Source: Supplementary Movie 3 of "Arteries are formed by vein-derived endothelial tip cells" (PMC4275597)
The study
The authors amputate fins of adult zebrafish and image the living, anaesthetised fish by confocal microscopy to follow endothelial cells while blood vessels regrow. They also study chemokine signalling mutants and trace cells in the mouse retina.

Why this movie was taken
It is part of the description of endothelial cell behaviour in growing vessels of the wild-type fin regenerate. Tg(fli1a:nEGFP)y7 labels the nuclei of all endothelial cells (green); Tg(-0.8flt1:RFP)hu5333 labels arterial endothelial cells (red). It is a single close-up view. Coloured circles and arrows, added by the authors, mark one tip cell (blue) and two stalk cells (magenta/pink and white). Tip cells lead a sprout; stalk cells follow and keep it connected to existing vessels. Frames are 15 min apart, and the printed clock runs from 0 to 4 h 15 min. The day after amputation is not stated for this movie (the study's 24 h movies started at 9 days), and no scale bar is visible.

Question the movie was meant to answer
What do individual tip and stalk cells do over a few hours in a growing vessel?

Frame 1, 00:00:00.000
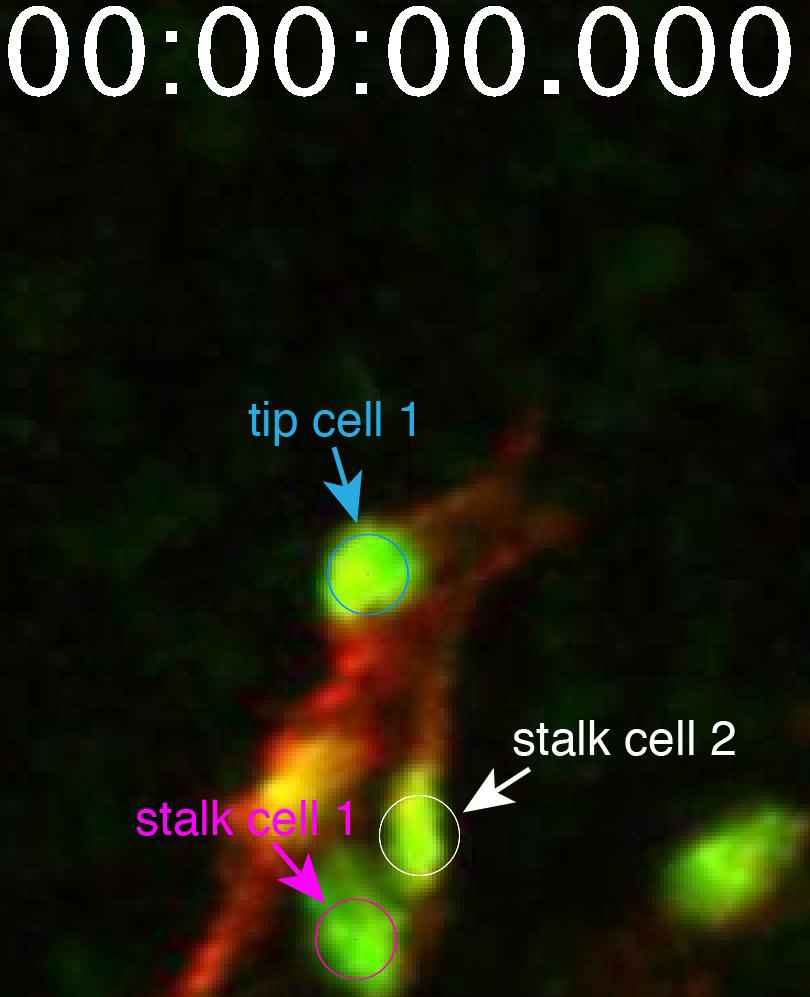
After amputation, a zebrafish fin regrows its bone, connective tissue and vessels together. Endothelial cells sprout from surviving vessels into the new tissue, probably drawn by VEGF from the regenerate. In other sprouting vessels, a tip cell senses such cues with long protrusions and pulls forward, while Notch signalling holds its neighbours as stalk cells, which divide, rearrange and keep the sprout joined to the circulation. These roles can be temporary, so tracking single nuclei tests whether tip and stalk cells keep their positions, move or divide.

Here fli1a:nEGFP marks each endothelial nucleus, while flt1:RFP reveals the bodies of cells with arterial-type expression. The sprout is already established: tip cell 1's compact, rounded nucleus lies near the front, and thin RFP-positive processes fork into tissue with no obvious endothelial nuclei. Their bases overlap a strand leading back to stalk cell 2, so not all need belong to the tip cell. Stalk cell 2's nucleus is elongated along that strand, as expected for a cell stretched within a narrow vessel. RFP is strongest around an unmarked cell behind the tip and faint around stalk cell 1, so arterial reporter expression is uneven. One frame cannot show movement, lumen or flow.

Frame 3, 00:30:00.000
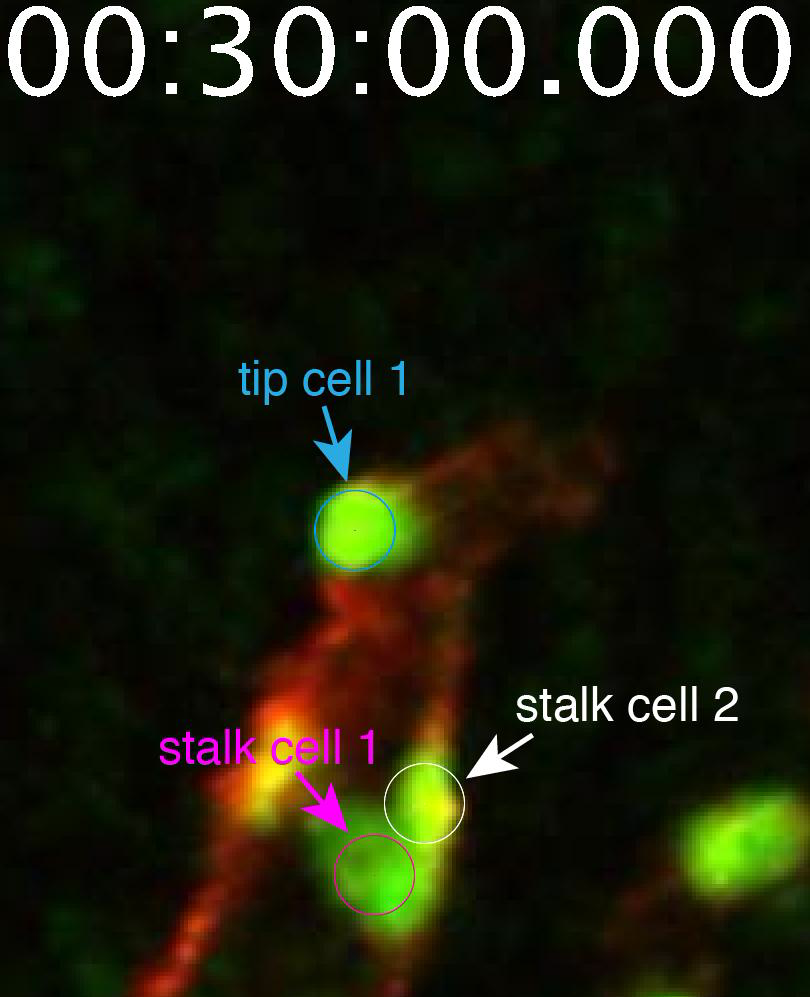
The sprout moves outward without exchanging its leader, but its cells move at different rates. Tip cell 1's nucleus goes forward about half a nuclear diameter and draws away from the RFP-rich unmarked cell behind it. The dim signal of the surrounding tissue shifts about as far, so the tip is probably carried largely by tissue growth or drift. Stalk cell 1 advances about half as far again and closes on stalk cell 2, mostly in the first 15 minutes, whereas stalk cell 2 barely moves at first and then shifts forward. The separate endothelial nucleus nearby moves only about half as far as the tip, so the shared motion is uneven; the changing spacing between nuclei is better evidence of active rearrangement.

Ahead of the tip nucleus, the RFP-positive processes have changed from a pointed, open fork to blunter ends lying closer together, consistent with actin-driven probing, though not proof of fusion. The RFP-positive strands behind remain continuous, so probably the cells slide along one another while keeping their junctions. None of the marked nuclei divides, so movement accounts for the new arrangement here.

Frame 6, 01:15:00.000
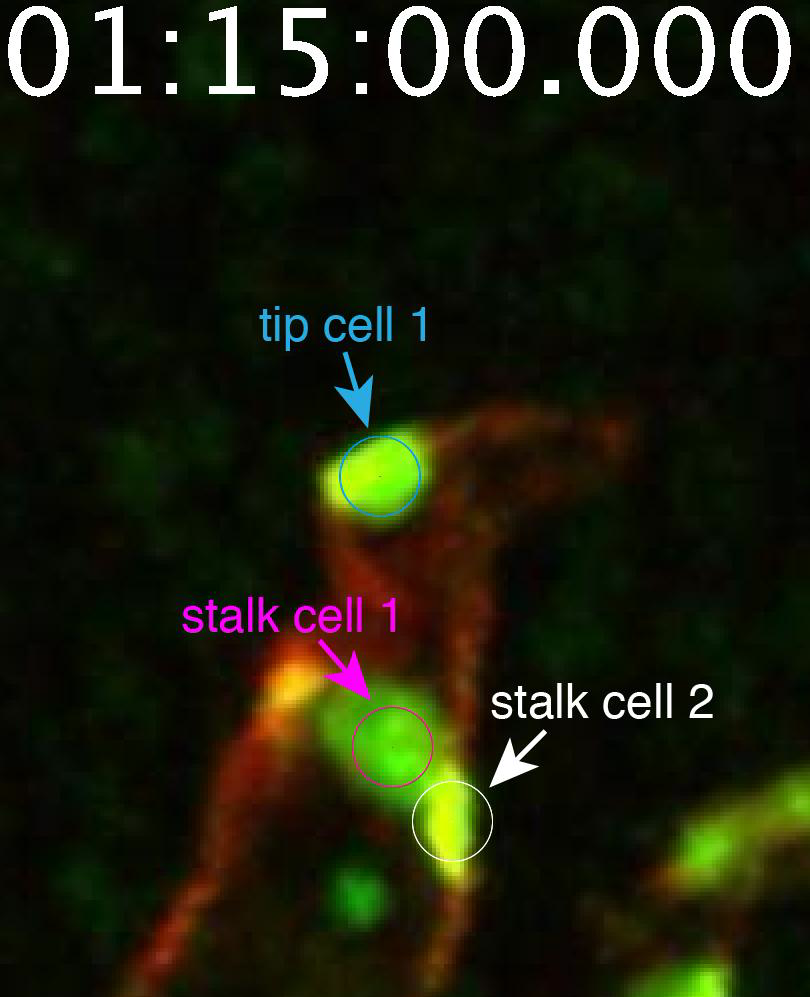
The stalk is reshuffling its cells while the tip keeps its leader. Stalk cell 1 overtakes stalk cell 2 in the first 15 minutes and then keeps advancing, covering more ground than tip cell 1 and far more than the dim surrounding tissue. Stalk cell 2 slips backward in that same first step and later regains about half the loss, its nucleus narrow and aligned with the RFP-positive strand. Opposite movements in touching cells cannot come from uniform tissue drift. Probably the cells crawl over one another by remodelling VE-cadherin junctions, as in zebrafish embryo vessels (PMC6119192), which would let them change order while both strands stay continuous.

Stalk cell 1's broad nucleus now lies obliquely between the two strands, so the cell may span them. The tip's RFP-positive processes briefly draw into a single point, then broaden again, suggesting continued probing.

No marked cell divides, but the separate endothelial cell nearby appears to: its nEGFP spreads into a long cell body at 1 h and is drawn out along the vessel by 1:15, as expected when the nuclear envelope opens in mitosis. A small nEGFP spot behind stalk cell 1 may be a nucleus entering the imaged volume.

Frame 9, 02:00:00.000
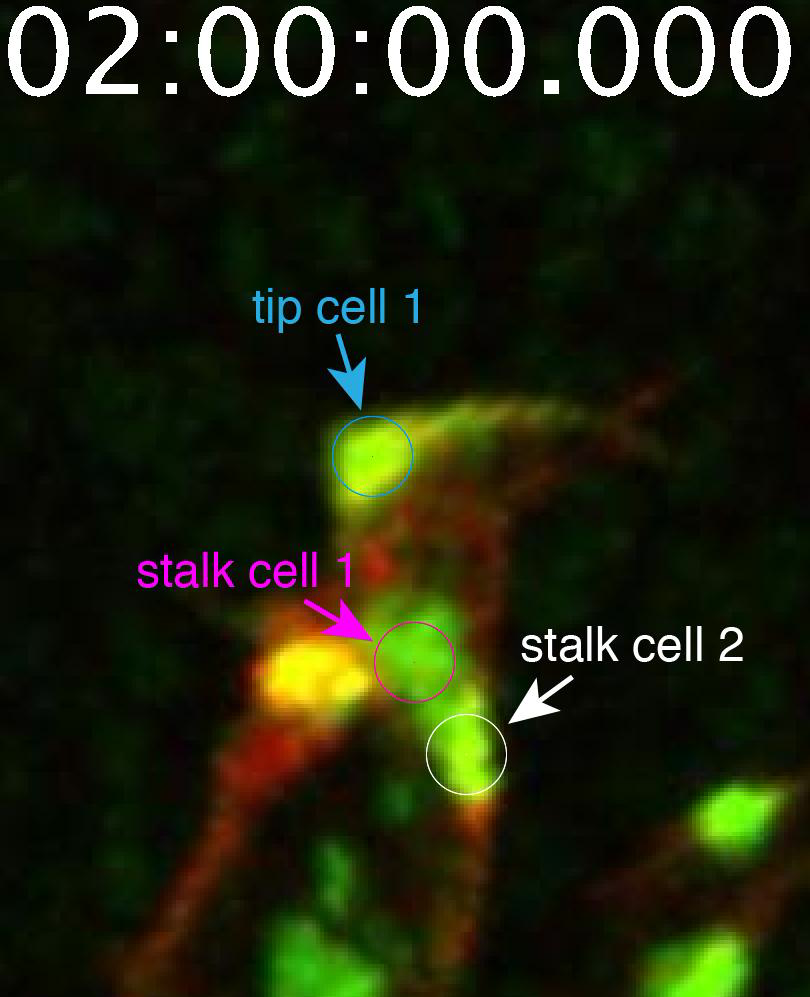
Both stalk cells now move up behind a slower leader. Stalk cell 1 makes most of its gain in the first 15 minutes, and stalk cell 2 makes its largest step in the last. Each travels about twice as far as the dim surrounding tissue, so drift alone is an unlikely cause. The tip nucleus advances least of the three, only about half as far as that tissue, and the sprout compacts behind it, probably supplying cells for further extension.

The separate endothelial nucleus nearby is compact again by 1:30, with nEGFP trailing outward along its vessel, consistent with one daughter of a finished division. By 2 h, nEGFP also fills the upper RFP-positive process of the sprout, tying that process to tip cell 1. The protein has probably leaked from the nucleus, as in that neighbour, because the envelope opens for mitosis, though the tip nucleus remains single and compact. The process ends fork and reach farther, so probing continues.

The unmarked RFP-rich cell swells and rounds with diffuse nEGFP, then shows a bright, lobed signal at 2 h. That sequence fits mitosis, but a nucleus shifting in depth could look similar; separating daughters would settle it. More nEGFP-positive bodies appear between the strands, their origin unclear.

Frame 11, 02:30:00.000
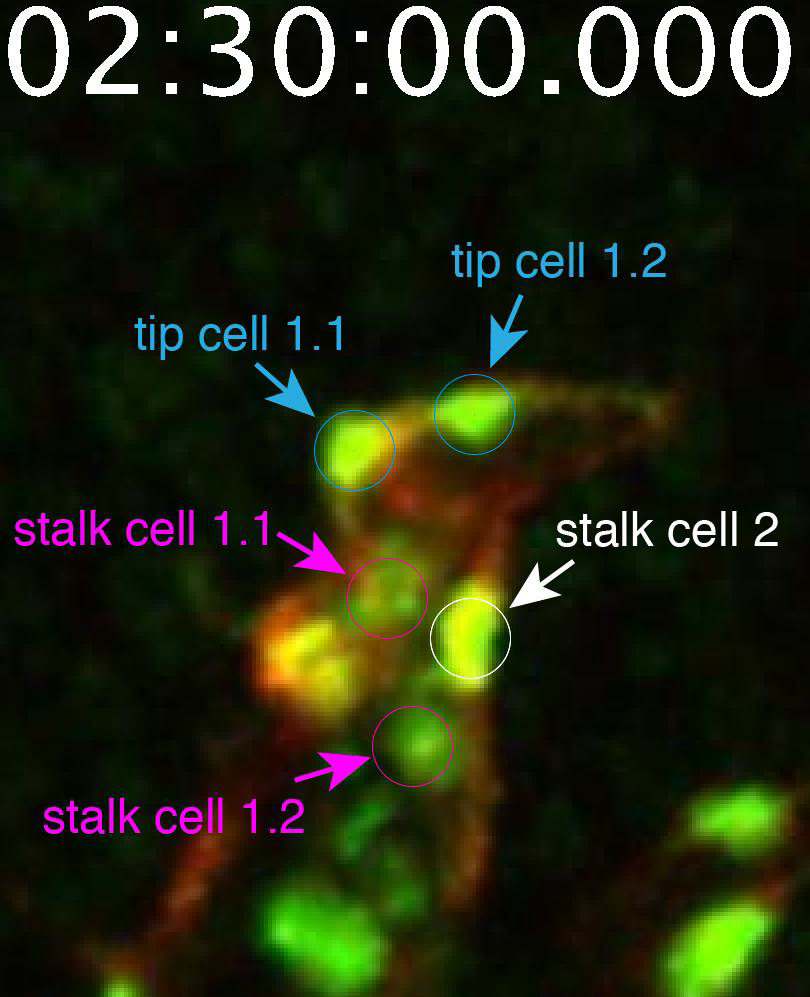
Both the tip and a stalk cell divide within the same half hour, so this sprout adds cells at its front as well as behind it. Tip cell 1 goes from one nucleus to a drawn-out pair by 2:15, then to two distinct nuclei. Daughter 1.2 moves out along the leading process while 1.1 stays near the mother's position, so the division lies roughly along that process. This supports mitotic envelope opening as the source of the earlier nEGFP leak; the signal is now concentrated in the daughters, probably by re-import. Tip cells are usually described as rarely dividing (PMC5426521); here leading and dividing are compatible.

Stalk cell 1's daughters, still overlapping at 2:15, separate forward and backward along the sprout. Stalk cell 2 advances past 1.2 by more than one nuclear length, several times the shift of the surrounding tissue, so rearrangement continues alongside division. The RFP-positive strand beside it is still continuous, but the strand behind the unmarked RFP-rich cell becomes much fainter. That cell's signal becomes more lobed, but separate daughters remain unproven.

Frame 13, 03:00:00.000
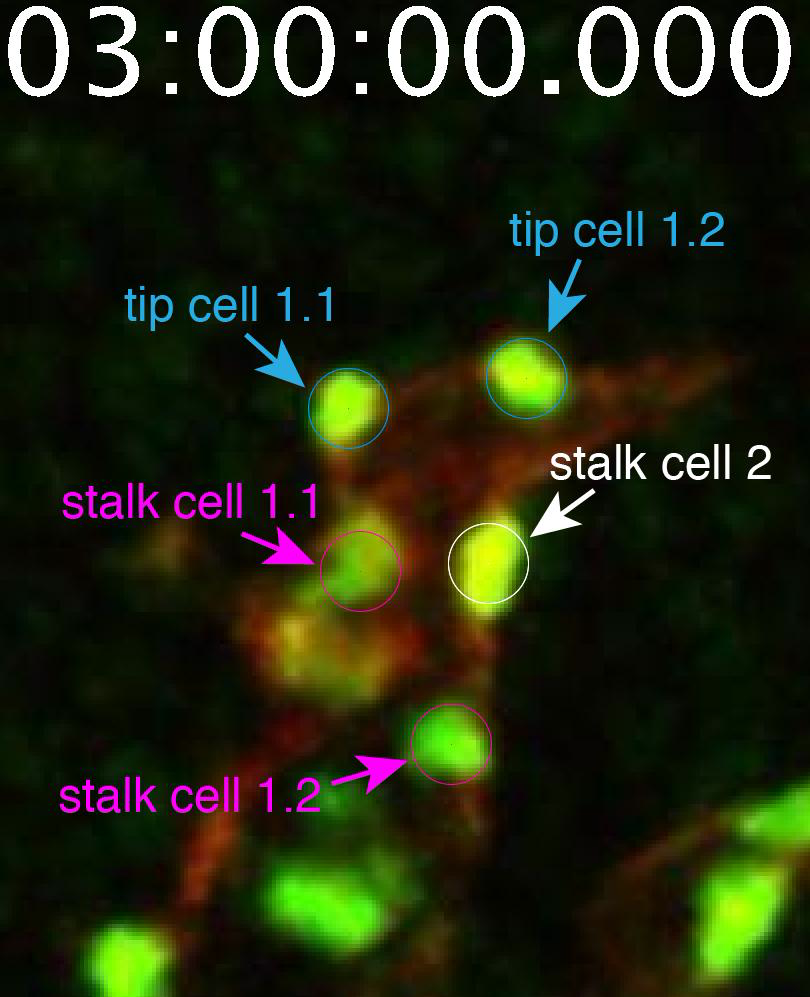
The sprout is distributing its new cells, and both tip daughters stay at the front. Tip daughter 1.2 moves away from 1.1 along the leading process, mostly in the first 15 minutes, and RFP-positive ends reach farther ahead. The nEGFP that spread between them fades while both nuclei stay compact and bright, supporting re-import after mitosis.

Stalk daughters 1.1 and 1.2 end up on opposite strands: 1.1 first moves up beside stalk cell 2, then shifts sideways, while 1.2 settles against the other strand. Stalk cell 2 climbs steadily, outpacing the modest forward shift of the surrounding tissue. Such spreading could supply both sides of a widening vessel, but no lumen is visible. RFP fades behind 1.2, so continuity there is less certain.

A thin side process containing RFP and nEGFP appears beside the unmarked RFP-rich cell at 2:45; it could belong to that cell or to stalk daughter 1.1, which shifts toward it. The RFP-rich cell then becomes dim and diffuse without clear daughters. Mitosis now looks less secure; movement in depth or cell damage remain possible.

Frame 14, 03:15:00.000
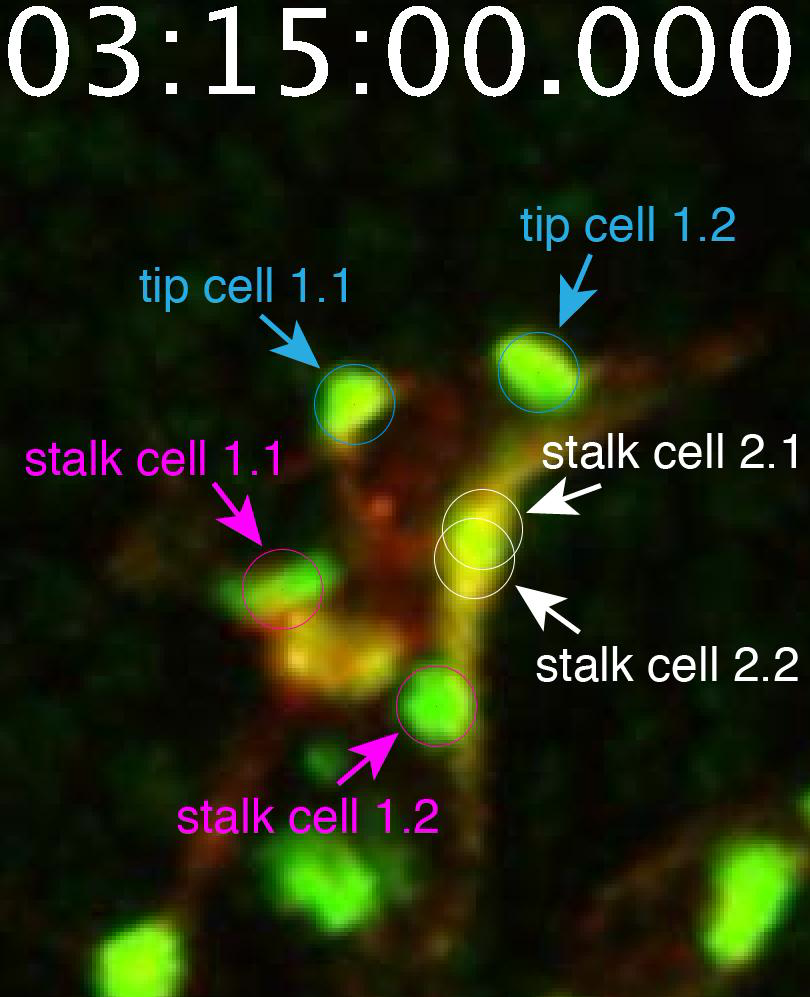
Stalk cell 2 now appears to enter division, so all three lineages the authors marked divide within about an hour. Its nEGFP, confined to the nucleus at 3 h, spreads through the RFP-positive strand while a compact bright centre remains, repeating the leak that preceded the tip cell's division. Nuclear envelope opening is the likely cause. The authors already mark daughters 2.1 and 2.2, but their signals overlap and no gap is visible yet.

The leak also outlines the cell. Stalk cell 2 seems to reach from the process below tip daughter 1.2 back past stalk daughter 1.2, so it probably keeps long extensions during mitosis, which could preserve connections while the sprout divides. The strand behind stalk daughter 1.2 therefore still looks continuous at this moment, although its RFP is faint.

Stalk daughter 1.1 moves outward, toward where the thin side process lay, and its nucleus stretches across the sprout, while 1.2 advances; the tip daughters nearly hold their spacing. The unmarked RFP-rich cell brightens and compacts again, so its dimming was not lasting loss.

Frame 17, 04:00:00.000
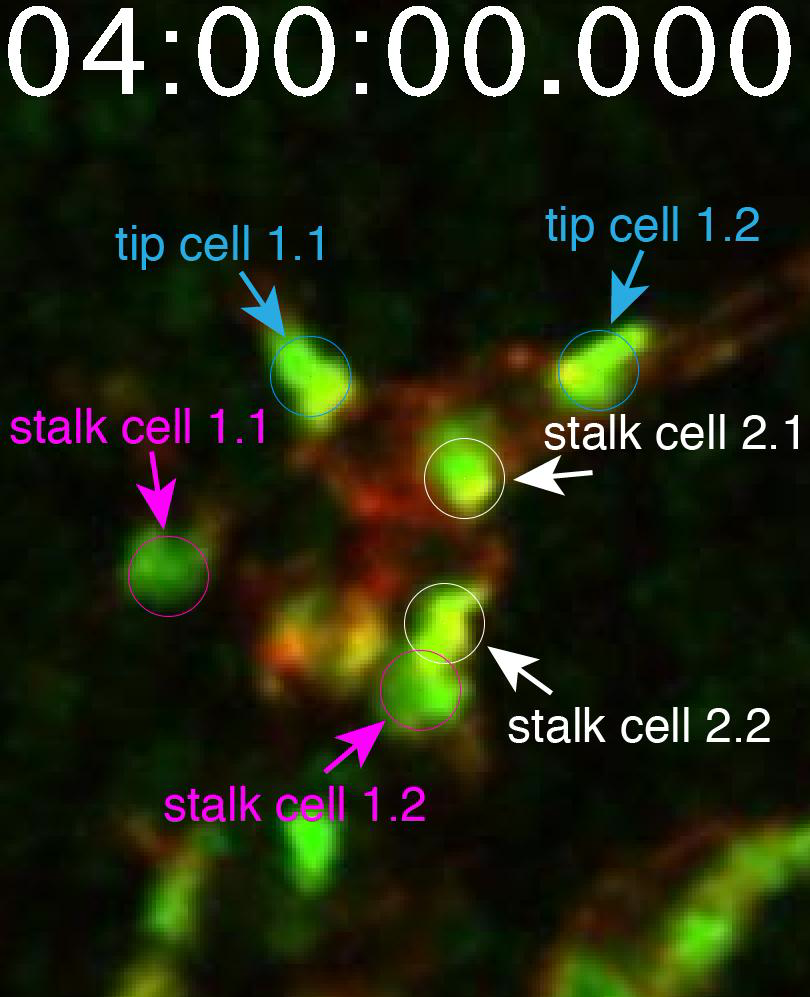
Stalk cell 2's division is confirmed, and the enlarged sprout is now spreading its daughters apart. By 3:30 two nuclei lie along the strand with an RFP-rich bridge between them, as expected of shared cytoplasm late in division. The bridge fades by 3:45 and nEGFP becomes nuclear again. Daughter 2.1 then holds its place, while 2.2 slips back against stalk daughter 1.2 as the surrounding tissue edges forward, so it moves actively.

The tip daughters diverge, mostly in the last 15 minutes. Each nucleus lengthens along its own RFP-positive process, 1.1 to one side and 1.2 along the original path, so one tip lineage may now lead two branches. Stalk daughter 1.1 moves outward from the sprout, fastest at first; its signal dims and partly returns, probably from depth.

Behind the sprout, both RFP-positive strands fade: one ends shortly behind stalk daughter 1.2 from 3:30, as the nEGFP leak clears, and the one behind the unmarked RFP-rich cell is nearly gone by 4 h. Endothelial nuclei still lie there, so RFP-poor cells may keep the connection. In the neighbouring vessel another nucleus leaks nEGFP at 3:45 and is drawn out by 4 h, apparently dividing too.

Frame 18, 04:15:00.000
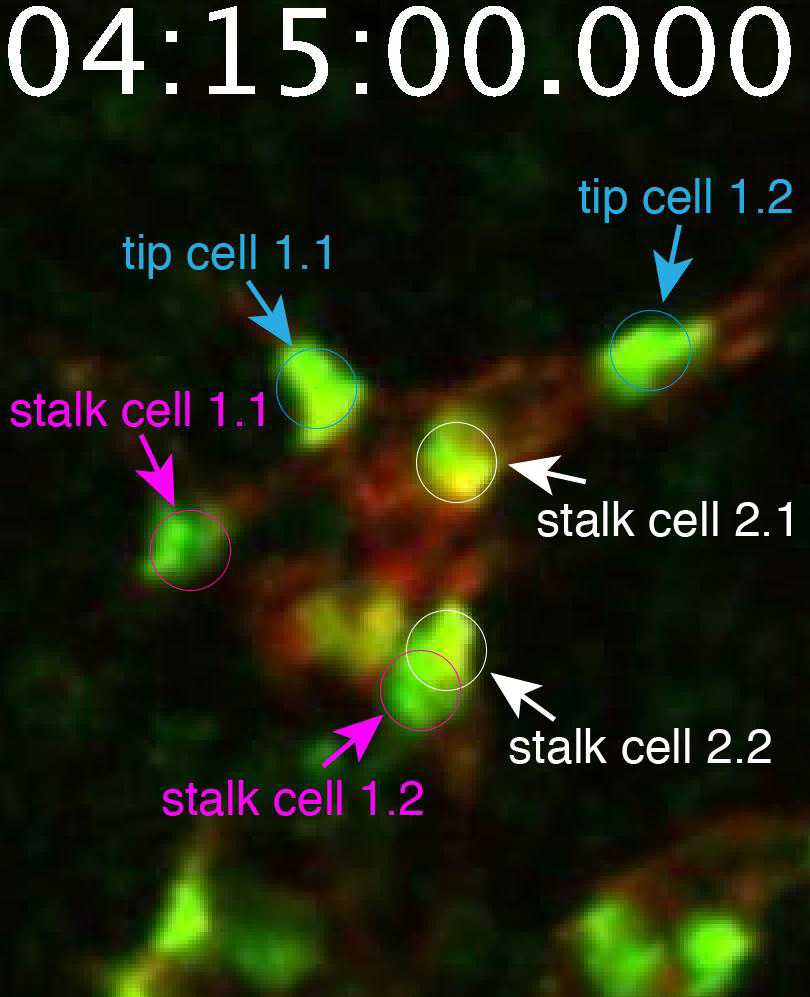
The sprout lengthens mainly through one tip daughter while its stalk cells keep shuffling. Tip daughter 1.2 makes a large step outward along its RFP-positive process, whereas 1.1 shifts slightly back, so the pair separates without both advancing; of the two possible branches, only 1.2's clearly extends. RFP-positive strands still run from its rear toward stalk daughter 2.1, so it probably pulls forward while staying joined to the sprout.

Stalk daughter 2.1 edges forward as 2.2 slips back and overlaps 1.2, which holds still, so these sisters continue to part by active movement. Stalk daughter 1.1 reverses, moving forward and back toward the sprout, with a faint RFP-positive strand between them. Its earlier outward movement was therefore not a lasting departure; it may be attached and probing.

The unmarked RFP-rich cell still shows no clear daughters. Three marked cells have become six, and in the neighbouring vessel the drawn-out nEGFP has resolved into compact nuclei, so division is not confined to this sprout. Neither a lumen nor RFP continuity behind the sprout is established.

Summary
After amputation, endothelial cells sprout into regenerating fin tissue, probably drawn by VEGF. Supplementary Movie 2 shows the same sprout, where the authors assign it to the medial vein. It grows by combining migration, changes in cell order and division, while the surrounding tissue also shifts outward. From 0 to 2 h, tip cell 1 leads while RFP-positive processes probe ahead, but its nucleus goes no farther overall than that tissue. Stalk cell 1 overtakes stalk cell 2 by about 45 min, and both later close up behind the tip. nEGFP spreads into the tip process at 2 h, probably as the nuclear envelope opens. By 2:30, tip cell 1 and stalk cell 1 have each divided. Stalk cell 2 shows similar spreading at 3:15 and has two separate nuclei by 3:30, so three marked cells become six. Tip daughter 1.2 then extends along the leading process while 1.1 stays near the front without advancing steadily. Stalk daughter 2.2 slips back toward 1.2, whereas 1.1 moves outward and partly returns. Both RFP-positive strands behind the sprout fade by about 4 h, which may mean RFP-poor cells there or a break. Junctional remodelling probably permits the reshuffling, but junctions, lumen and flow are not visible.

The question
The movie answers this clearly for the three marked lineages, but only partly for tip and stalk cells generally. The tip cell leads, divides by 2:30 and keeps both daughters near the front; they diverge by 4:15, and only 1.2 clearly extends its branch. Stalk cells change order (0:30–1:15), divide (2:15–2:30 and 3:15–3:30) and move independently, including backward (2.2, 3:30–4:15). Thus stalk cells are not a passive chain, and leading does not exclude dividing. No marked stalk cell clearly replaces the tip lineage. One sprout over 4 h 15 min cannot show how typical this is, or each cell's final vessel identity.

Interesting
1. All three marked lineages divide within about 75 minutes. Two unmarked cells in the neighbouring vessel also divide (about 1:00–1:30 and 3:45–4:15), and Supplementary Movie 2 marks many more, so division is common here and near-synchrony may be chance. A shared growth signal remains possible, with low confidence. Test with an endothelial FUCCI reporter across many sprouts, with and without VEGF inhibition.

2. The tip sisters lengthen along separate processes and diverge, but only 1.2 clearly advances. One division might seed a branch, with Notch or local cues making the sisters unequal. In Supplementary Movie 2 both branches persist, and the one on 1.1's side later reaches farthest. Its leader is uncertain, because stalk daughter 1.1 comes alongside tip daughter 1.1 at about 6 h. Branching is thus well supported; the tip lineage's lead in both branches is not. Test with a membrane marker, single-cell labels and a Notch reporter.

3. The unmarked RFP-rich cell starts ahead of stalk cell 1 but is overtaken, and by 4:15 it lies behind both tip daughters and stalk daughters 1.1 and 2.1. Strong arterial-type expression might accompany slower advance, but its total advance is only slightly less than that of tip daughter 1.1 or stalk daughter 2.2, so the link is speculative. The authors do not mark it as dividing in Supplementary Movie 2, so mitosis is unlikely; depth or damage could explain its changing signal. Test by photoconverting single cells and comparing flt1:RFP level with migration and later arterial position.

